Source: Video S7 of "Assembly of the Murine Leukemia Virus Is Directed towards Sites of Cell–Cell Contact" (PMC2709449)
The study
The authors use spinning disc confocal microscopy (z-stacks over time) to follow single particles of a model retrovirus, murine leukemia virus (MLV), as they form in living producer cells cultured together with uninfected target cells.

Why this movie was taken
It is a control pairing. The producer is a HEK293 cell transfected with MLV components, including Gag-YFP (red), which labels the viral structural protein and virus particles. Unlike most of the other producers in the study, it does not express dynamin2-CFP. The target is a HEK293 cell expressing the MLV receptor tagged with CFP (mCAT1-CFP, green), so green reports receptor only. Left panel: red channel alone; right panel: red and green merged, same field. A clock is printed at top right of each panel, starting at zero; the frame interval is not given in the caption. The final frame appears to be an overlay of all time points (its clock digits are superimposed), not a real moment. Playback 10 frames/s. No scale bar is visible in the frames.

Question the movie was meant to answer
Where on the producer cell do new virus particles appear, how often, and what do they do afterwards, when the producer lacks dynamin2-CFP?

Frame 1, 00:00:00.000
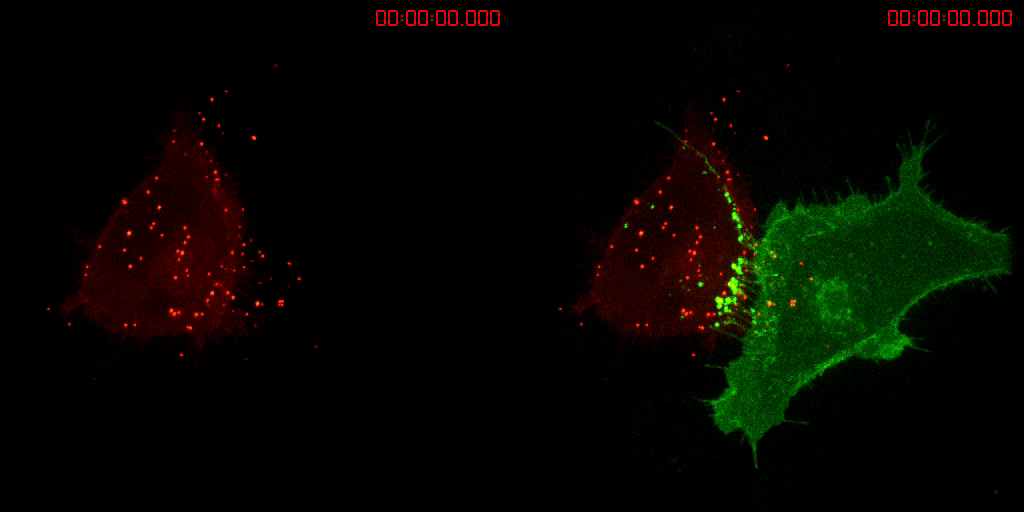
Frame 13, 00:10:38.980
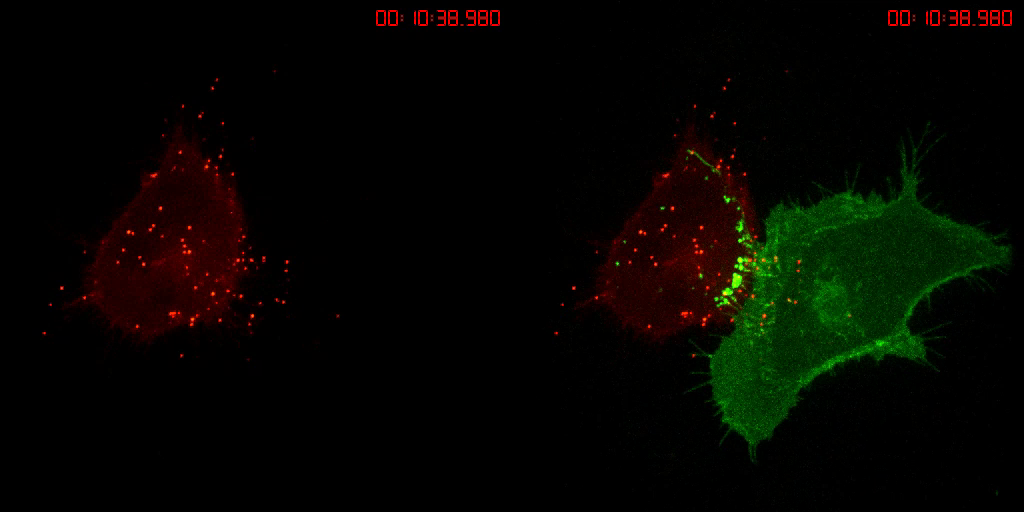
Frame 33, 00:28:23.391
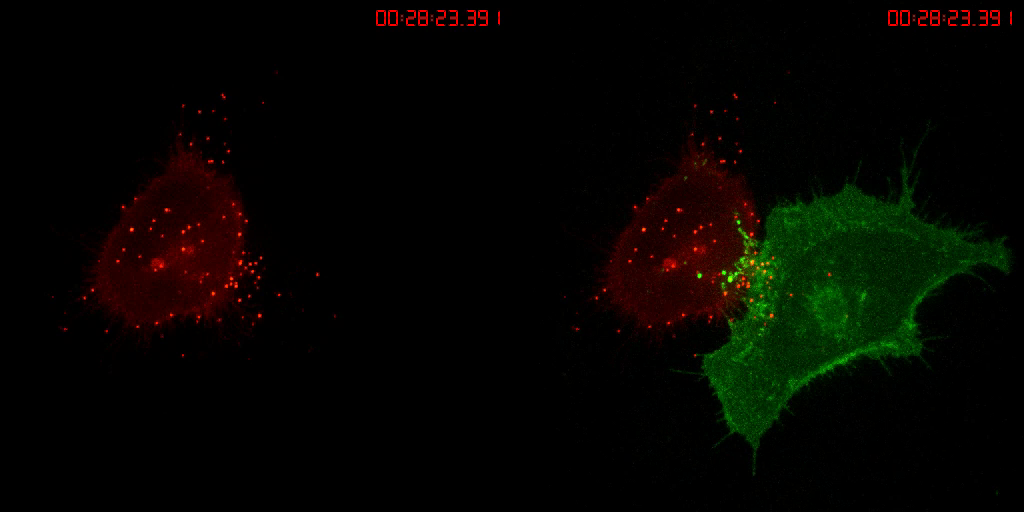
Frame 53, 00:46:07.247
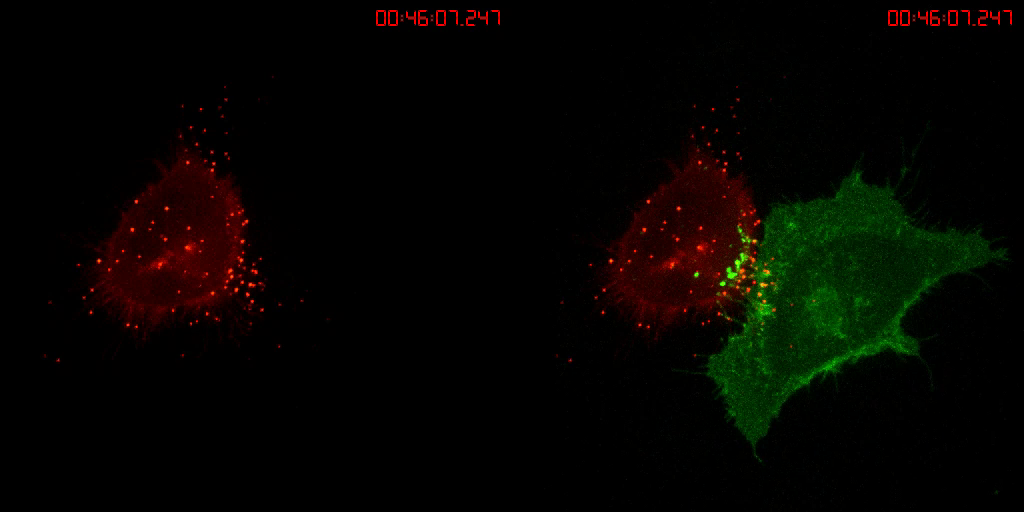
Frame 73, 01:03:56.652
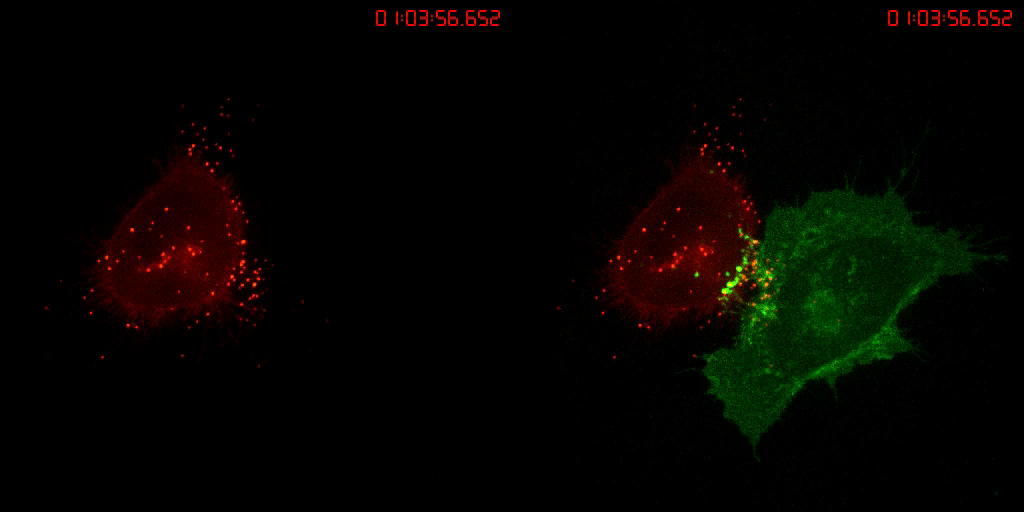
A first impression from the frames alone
Particle births come as one burst that ends while Gag builds up on an internal linear store. Seen in the movie and earlier notes: nearly all clear births start between about 7 and 52 min. None is convincing in the second half, although the cell keeps a diffuse Gag-YFP pool. Inside the producer, diffuse Gag patches brighten from about 17 min, elongate, and resolve by about 1 h 04 min into a chain of bright puncta that then stays. Inference: surface assembly may stop because cytosolic Gag falls below an assembly threshold or because Gag is diverted to an internal compartment. Light damage or poorer detection after bleaching could also end the burst. A linked switch from surface assembly to internal accumulation is not addressed by the background.

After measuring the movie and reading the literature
Virus births stop midway; internal Gag starts earlier
In this two-hour movie of one cell, 25 of 28 detected new virus particles appear in the first hour, and an internal store of virus protein forms before most of them, so the movie gives no support for the store being the off-switch.

What cannot be tested here comes first: no movie varies the light dose or marks endosomes, so the cause of the stop stays open.

In this control movie one virus-producing cell stops starting new particles after about an hour and gathers Gag into a line of spots near its nucleus. The first reader proposed one switch. Both halves are seen; the switch is not supported.

Of 28 birth candidates, 25 begin in frames 14-63 and three, two of them doubtful, later, roughly a 13-fold fall in rate. Fake births planted early and late were recovered equally, though only about 38% of them. Births before frame 9 cannot be scored and many particles already exist, so an end is shown, not a burst.

The store begins too soon to be a simple stop signal. A patch is visible by frames 9-12 and near its plateau by 20-25, while 22 of the 25 early births come after frame 20. It resolves into puncta by about frame 74. It holds about 4-8% of the cell's signal. In Video S4 births dwindle after frame 54 (14 before, 3 after) with no such store. Two facts point the other way. Video S3 has both an end of births in the authors' table and an internal patch, so two of three stopping cells carry one. And the store's second, slower rise in this movie overlaps the end of births.

The cell does not run out of cytosolic Gag: raw signal peaks around frame 60 and, corrected for bleaching, climbs and levels. Estimated input of fluorescent Gag falls to about zero between frames 60 and 110, and the membrane rim fades, more slowly. A supply failure would fit, but in S4 input stays positive after births end, and in S3 raw cytosol still rises. So supply is a possibility for one cell. Light damage also fits, since both cells retract, yet S5 gives candidates to frame 96 and the paper's long movie assembles in waves.

The paper gives only totals for this movie, 36 plus 26 events. Its Table S1, for Video S3, puts 52 of 52 events in frames 1-76 of 157, without comment in what I read; my own detector, confounded by printed marks, gave 8 of 26 candidates later. MLV Gag in late endosomes is well documented by electron microscopy. What remains new is small: the relative timing of store and births in one cell.

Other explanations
1. Poorer detection after bleaching: not supported, recall equal early and late. About 0.05. 
2. Cytosolic Gag falls below an assembly threshold: disfavoured. Raw cytosol is at or near its maximum when births end in S7 (46), S4 (35-39) and S3 (about 50-60). Caveat: rounding concentrates signal and Gag-YFP brightness does not report assembly-competent Gag. About 0.08. 
3. Gag diverted into the internal store: store holds only about 4-8% of cell signal, starts about 50 frames before births end, and is missing in S4. For: present in S7 and S3, and its slow second rise overlaps the end of births in S7. About 0.15. 
4. Light damage: for, both cells retract (target 45.2k to 29.0k px). Against, S5 gives candidates to frame 96, and the paper's 8.5 h movie keeps assembling in waves. Dose per frame unknown. About 0.4. 
5. Natural end of a contact-induced wave: paper reports contacts of about 1 h with down-regulation. Against, births at free margins stop too. About 0.2. 
6. Store built from endocytosed surface particles: column and lower-edge cluster fade while the patch grows; no particle was followed in. Untested. (Items 3-5 are not exclusive; 6 concerns origin of the store.)

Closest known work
Nearest opened: PMC1434767 (passages). Same: MLV Gag and particles accumulate inside cells, in Lamp1-positive late endosomes, even with Gag alone. Differs: fixed-cell electron microscopy, no time course, no link to surface births. It cites Sherer et al. 2003, live MLV budding into multivesicular bodies (not opened). PMC2709449 (source, opened): Table S1 shows the same one-sided birth timing for Video S3; no internal store discussed in what I read. PMC2766258 (opened in passages): live HIV-1; no intracellular assembly or vesicular Gag traffic seen; its phases are per particle. PMC7351720 (abstract only): HIV Gag internalised under CCDC8 overexpression. PMC1570462 (abstract only): MLV Gag at plasma membrane and in multivesicular bodies. Left as new: only the timing, in 1 cell, of the live build-up of an internal store relative to the end of surface births.

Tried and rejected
Detection loss by bleaching: not supported by the spike-in test. Cytosolic depletion: bleach-corrected cytosol does not fall. Sharp rim loss at the end of births: rim fades gradually and later. Falling Gag supply as a general cause: fits S7, not S4 or S3. First bleaching analysis printed nothing, redone. Detector on S3 confounded by printed marks; it gave 8 of 26 candidates after about frame 80, against Table S1. No identical consecutive frames (minimum difference 0.46).

